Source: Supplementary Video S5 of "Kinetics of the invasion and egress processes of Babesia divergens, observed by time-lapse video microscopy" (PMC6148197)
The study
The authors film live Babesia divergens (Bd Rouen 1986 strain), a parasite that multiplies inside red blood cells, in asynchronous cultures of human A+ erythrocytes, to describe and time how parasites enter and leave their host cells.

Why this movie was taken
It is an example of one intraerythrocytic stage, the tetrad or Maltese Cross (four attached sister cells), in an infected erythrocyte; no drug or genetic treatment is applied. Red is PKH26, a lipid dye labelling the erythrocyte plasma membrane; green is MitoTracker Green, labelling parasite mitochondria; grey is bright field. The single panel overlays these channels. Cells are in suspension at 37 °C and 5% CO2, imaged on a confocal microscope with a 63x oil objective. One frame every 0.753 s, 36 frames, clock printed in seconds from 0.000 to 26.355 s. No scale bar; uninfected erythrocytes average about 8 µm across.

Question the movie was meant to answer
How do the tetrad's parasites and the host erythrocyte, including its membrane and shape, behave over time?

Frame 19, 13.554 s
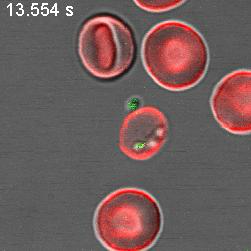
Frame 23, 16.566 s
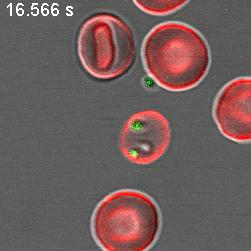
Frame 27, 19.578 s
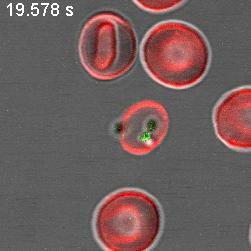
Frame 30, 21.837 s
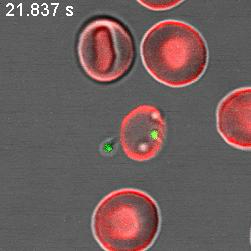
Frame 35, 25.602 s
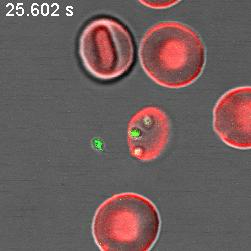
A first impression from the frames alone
The freed parasite and its ghost host move in opposite directions while in contact, as if the parasite pulls itself along the ghost. Within one 0.75 s interval the freed sister slides roughly 3 µm around the ghost's outer surface. The ghost's centre jumps about 1.2 µm roughly the opposite way along the same axis (scaled to 8 µm neighbours), while the uninfected cells hardly move. Flow or stage drift would carry both the same way, so opposed motion suggests a traction force between them and supports active surface motility. It also implies brief attachment to a membrane the parasite has already left. The notes used speed alone to argue for motility. One interval is thin evidence.

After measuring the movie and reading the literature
Freed parasite displaces its old host cell once
In one 0.75-second step a freed Babesia parasite slipped down the outside of the emptied red cell it had left while that cell jumped up, but the parasite moved nearly as fast with no cell in contact, and large displacements of touched cells usually go with the parasite or sideways.

What could not be tested comes first: contact is seen only in projection, at one frame per 0.75 s, with no motor inhibition. The counts speak against a general recoil.

A tetrad of Babesia divergens breaks up, one sister leaves, and three stay in the shrunken host. About ten seconds later the free sister returns and passes down the outside of that ghost. Did it pull itself along it?

The motion is real. Between frames 26 and 27 the parasite goes about 2.7 um down and left around the rim, while the ghost moves about 1.2 um up. Both its edges shift by some ten pixels, at every threshold. Neighbours shift about 2.5 pixels in mixed directions. With the parasite well clear, 14 of 14 ghost steps are 4.4 pixels or less. Two of three retained sisters ride with the ghost. A force from the outside parasite is the likely cause.

'Opposite along the same axis' is too strong. The angle is 129 degrees; both move left, and a simple force-free pair would send the ghost right. The parasite is off-focus and overlaps the rim, so shoving or tilting is possible too. The next step is co-directional, and the ghost drifts back by more than half.

The parasite did not need the ghost: it moved 20.0 pixels in 24->25 with no contact in view, nearly the same as the 22.6 in contact.

Opposed motion is rare. It is 1 of 9 near-contact steps in S5, whose largest ghost step, at exit, is co-directional. Among 12 large displacements of touched cells in S1 and S8, 7 go with the parasite, 4 sideways and 1 against it. That one, S8 23->24, comes as the parasite departs after dragging the ghost, and looks like spring-back. S5 had no such preceding drag.

The source paper already says that free merozoites drag, flip, displace and deform erythrocytes. Its Fig 3c stops at 16.6 s, before this event. Babesia bovis merozoites glide by an actomyosin-dependent process and pull red-cell membrane on departing. Traction by sporozoites has been measured on gels. What is left as new is one opposed step of a former host.

My judgement: a genuine single-interval event, most likely a motile parasite pushing or pulling a light, free membrane. Gliding recoil is compatible but untested, about 30%. Faster imaging in depth, with motor inhibition, would be needed.

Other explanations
1. Push, wedge or out-of-plane tilt: the off-focus parasite overlaps the rim and shoves or tips the ghost. For: minor axis 52.6->48.8 px. Against: top and bottom edges shift equally. About 35%.

2. Retained sisters move the ghost from within. For: three remain inside and are motile. Against: two matched bodies keep nearly the same relative position and 14 of 14 no-contact steps are small; the third was not followed. About 15%.

3. Coincident release of an adhesion or elastic return. For: the ghost partly returns, and the S8 ghost springs back at 23->24. Against: no preceding drag here. About 15%.

4. Flow, stage drift or segmentation error. Against: neighbours go in mixed directions by about 2.5 px; stable over five thresholds. Under 5%.

5. Rolling as one body. Long-axis angle changes only 3 deg while the parasite moves about 65 deg. Unlikely, though outline axis does not track membrane material.

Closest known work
PMC6148197 (opened, source): nearest. Same species and movie; free merozoites drag, flip, displace and deform erythrocytes. Left as new: one opposed step of an emptied former host during re-contact.

PMC3323635 (opened, passages): B. bovis merozoites glide by an actomyosin-dependent process, attach to several cells and pull the RBC membrane when departing. Differs: species, intact cells, no opposed displacement of a ghost.

PMC13212327 (opened, passages; review): Plasmodium merozoites glide on and deform red cells before invasion. Differs: genus, intact target cells.

PMC12884444 (opened, passages): traction of Plasmodium sporozoites on gels, with rearward adhesin flow; the expected mechanism of recoil. Differs: stage, artificial substrate.

PMC6715253 (seen in a search only): B. divergens genomics of invasion and egress.

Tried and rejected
Drift, flow, segmentation artefact and repeated frames rejected. Counter-motion of retained sisters: two of three followed, they ride with the ghost. Rigid rolling: outline turned 3 deg.

S1, watershed cell tracking with hand-read parasite positions: seven contact displacements over 7 px have cos 0.42, 0.85, 0.09, -0.06, 1.00, 0.12, 0.92. Smaller ones of 1.3-5.4 px include negatives (-0.41 to -0.94), all below that interval's 95th percentile of cell steps.

S8 (cosines worked out from its listed positions): 14->15 about 0.87, 15->16 about 0.15, 16->17 about 0.99 (neighbour moved alike), 22->23 about 0.72, 23->24 about -0.53. Watershed errors are possible where the ghost touches a neighbour; frames 22-24 agree with a check by eye. My first version missed 23->24 as an opposed step.

S3: a free parasite stays beside a ghost whose edge steps are at most 4.2 px over 73 steps; that ghost touches a neighbour, a weak control. A check failed on a code error.

